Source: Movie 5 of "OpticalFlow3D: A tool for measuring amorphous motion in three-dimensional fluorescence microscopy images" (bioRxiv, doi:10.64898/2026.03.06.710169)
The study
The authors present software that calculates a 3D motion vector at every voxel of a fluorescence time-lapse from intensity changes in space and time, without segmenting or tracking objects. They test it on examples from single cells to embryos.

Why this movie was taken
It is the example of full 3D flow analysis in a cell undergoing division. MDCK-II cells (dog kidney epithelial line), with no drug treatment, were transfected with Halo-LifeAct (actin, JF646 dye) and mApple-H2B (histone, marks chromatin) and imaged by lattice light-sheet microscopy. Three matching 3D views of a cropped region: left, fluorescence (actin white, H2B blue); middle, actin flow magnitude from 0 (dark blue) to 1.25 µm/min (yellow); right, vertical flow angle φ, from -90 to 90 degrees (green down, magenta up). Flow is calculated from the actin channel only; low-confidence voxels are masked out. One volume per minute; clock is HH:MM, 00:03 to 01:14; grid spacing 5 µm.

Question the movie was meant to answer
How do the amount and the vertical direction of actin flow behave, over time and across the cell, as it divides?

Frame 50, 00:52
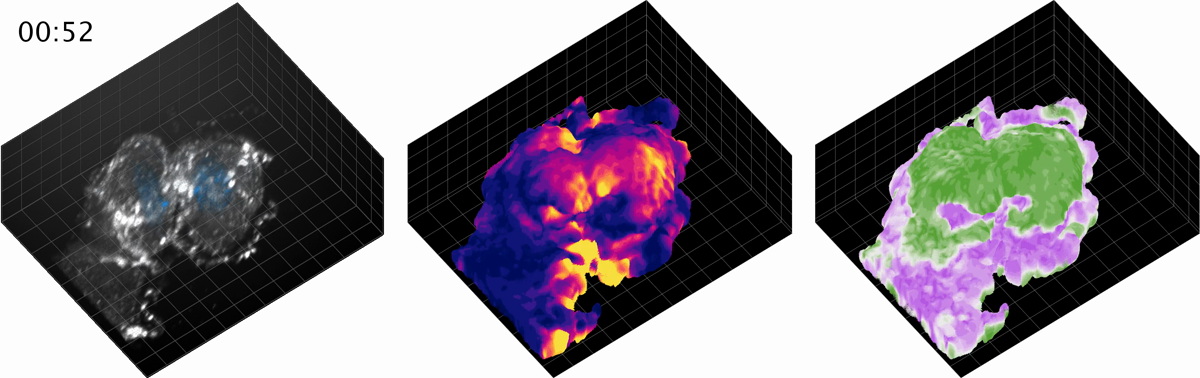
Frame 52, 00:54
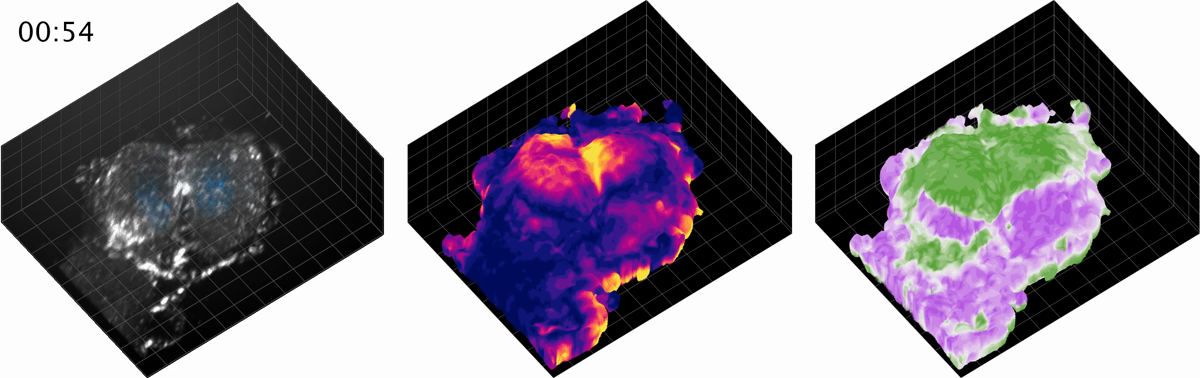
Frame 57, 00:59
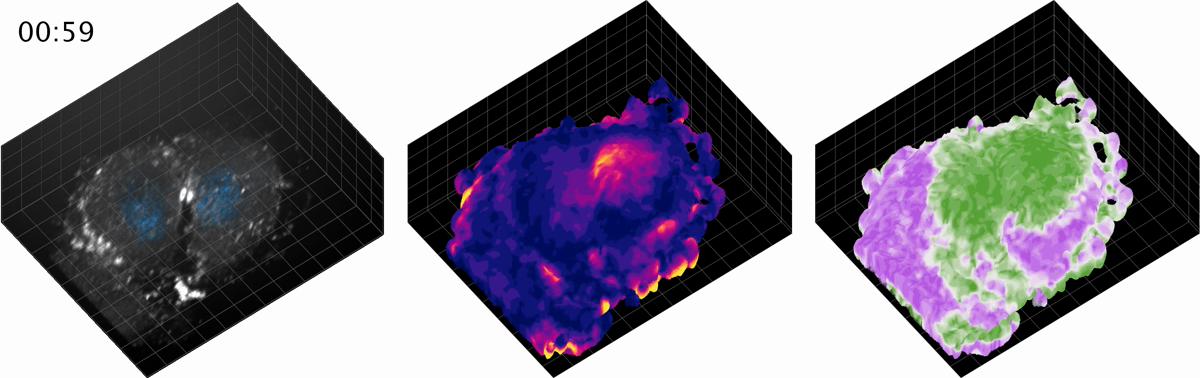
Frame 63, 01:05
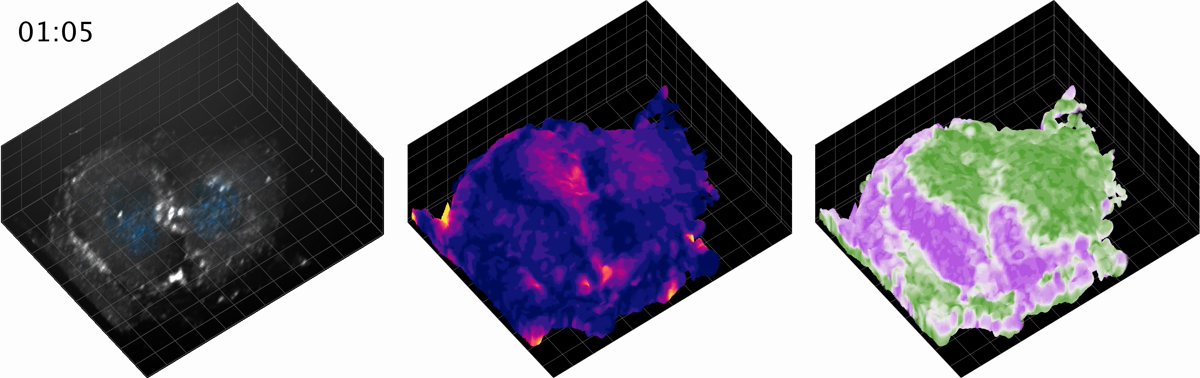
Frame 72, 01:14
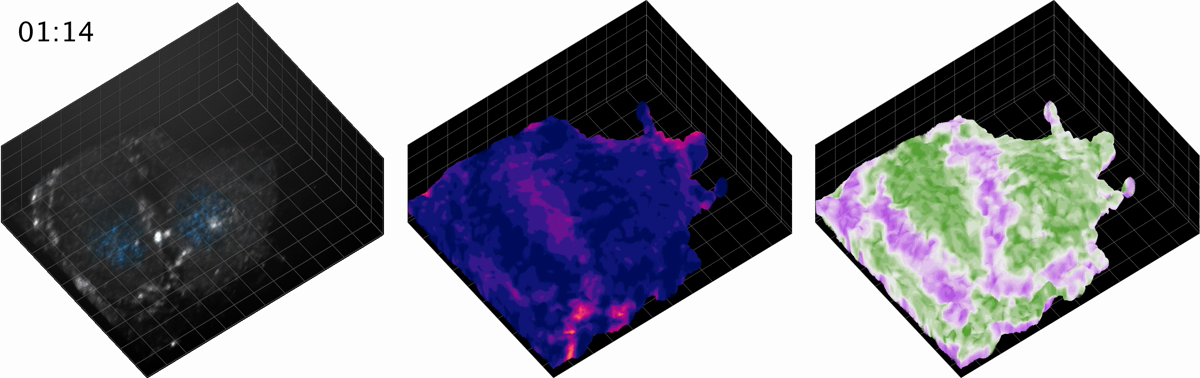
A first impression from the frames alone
Opposite vertical flows on the two walls of the daughter cleft, suggesting that the boundary moves sideways toward the neighbour-side daughter. The frames show a narrow downward tongue on the neighbour-side wall of the cleft directly against upward flow on the other daughter's wall, with a sharp border at 00:57 and again about 01:01-01:09. By 01:11 an upward line replaces it. The notes call this a shrinking cleft flow and then a filling cleft. Geometry offers another reading: if a V-shaped valley shifts sideways, the wall it moves into falls and the wall behind it rises. Inference: the new interface slides or tilts toward the neighbour-side daughter before it settles, perhaps because the daughters differ in tension or adhesion. Shear of one daughter past the other is an alternative.

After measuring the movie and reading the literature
Opposite vertical flows line a daughter-cell cleft
In one dividing dog kidney cell, actin on the two sides of the groove between the flattening daughters often appears to move in opposite vertical directions, but whether this means the groove slides sideways could not be settled from the movie.

The tests that would settle this finding, cross-sections through the cleft and horizontal flow vectors on its walls, cannot be run on a rendered movie. The substitute, whether opposite flows appear when the cleft moves, gives a mixed answer and fails in the near part where the finding was placed.

What is seen is one division. As the daughters flatten, actin on the neighbour-side wall of the groove often moves down while the other wall moves up. Measured at the midpoint between the nuclei without searching for a step, this holds in 9 of 13 frames from 00:57 to 01:09 on the nuclear axis, 9 of 13 a little nearer the viewer, 6 of 13 nearer still, and 0 of 13 on the far side. Positions 30-50 px away from the cleft show it in 0 to 2 of 13. It is therefore more than noise, but less continuous than described. The upward line at 01:11 does not replace the downward wall: the pair persists in 8 of 8 late frames on the axis.

For a sideways shift: on the nuclear axis the pattern is in 0 of 7 frames while the pair is nearly still, then 6 of 7 and 8 of 8 once it moves left. The bright spot between the nuclei, presumably the midbody, also moves from about 0.6 to 0.45-0.49 of the way between them.

Against it: nearer the viewer the pattern is already present in 4 of 7 and 5 of 7 frames before the pair moves, and at the nearest line in only 1 of 7 as it moves. An earlier leftward movement gives 0 of 8 on the axis and 3 of 8 nearer, with the reverse in 4 of 8. The near groove shows no leftward slope in noisy tracing. After 01:06 the spot stops moving between the nuclei but the pattern continues. The paper's own translation test, on another cell, returns nearly horizontal flow for sideways motion.

I lean, at about 40%, to a pair that moves sideways as it sinks. Unequal flattening without a shift is nearly as likely (35%). Sample drift may contribute: debris in Movie 6 moves left and up, Fig. 5F has an upward band at 55-65 min, and no registration is described, though drift estimates conflict.

The paper reports only pooled downward flow; Fig. S2 shows these lattice data before the cleft period. Six searches found no match; the nearest opened paper concerns midbody position in MDCK cysts. Tension, adhesion and a role for the neighbour are untested.

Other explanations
1. Unequal flattening of the two daughters, without a shift (about 35%). For: it accounts for the near pattern at f51-57 while the pair is nearly still; an upward flank ring surrounds both daughters. Against: does not by itself predict the onset on the nuclear axis at f59 or the relative shift of the bright spot.

2. Uncorrected sample drift as main cause (about 10%; it may contribute more widely). For: debris in Movie 6, from the same acquisition, has median motion (-0.57,-0.93) px/min at f52-58 and (-0.67,-1.0) at f58-64; its nucleus also moves left and up; Fig. 5F shows an upward band at about 55-65 min in the neighbouring cell; Methods describe no time registration for these data. Against: 3-4 tracks per window, wide scatter, and a voting estimate disagrees, even in direction, at f58-64; cannot move the bright spot relative to the nuclei.

3. Flow-estimate error at a narrow bright interface (about 10%). For: smoothing spans neighbouring voxels and optical flow is not translation. Against: the pattern lasts many frames and control positions nearly lack it at n=0 and 25.

4. Shear of one daughter past the other (about 5%). No evidence for it; not excludable without 3D vectors.

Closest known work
Nearest opened outside paper: PMC5117205 (passages read). Same: MDCK cells, position of the midbody after division. Differs: 3D cysts, PRL-3 overexpression, apical versus lateral position, no actin flow. Left as new here: only the opposite vertical flow signs on two cleft walls in one division.
Source paper (opened): same movie; reports pooled downward respreading flow only.
Abstract openings only, not opened: PMC5702049 (sisters staying together or separating in organoids), PMC7394549 (chiral counter-rotating flows in C. elegans division), PMC10214399 (MDCK boundary fluctuations).
Seven literature searches... counted by call: 17, 18, 19, 26, 28, 29 (six) found no report of opposite vertical flow on daughter cleft walls; titles and abstracts only, so absence is weak evidence.

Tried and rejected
- Correction to my first submission: I read the bands of a check one column off. The '12 of 14' count given for the nuclear axis belonged to n=25, and was 11 of 14 there. Replaced by unsearched counts.
- Searched step positions: biased toward finding a step; controls show they are not specific at n=45.
- Fixed-row kymographs: ignored panel offsets and mixed sinking with sideways motion.
- Darkest-pixel groove tracing: jumps of over 20 px at n=45; weak test only.
- Drift voting: broad, conflicting peaks; drift size unresolved and not subtracted.
- Far interface displacement at n=-25: not converted to µm because height and floor position are confounded.
- Last line of a check failed with an index error; the fraction values come from a check.
- Frame differences showed no repeated frames.

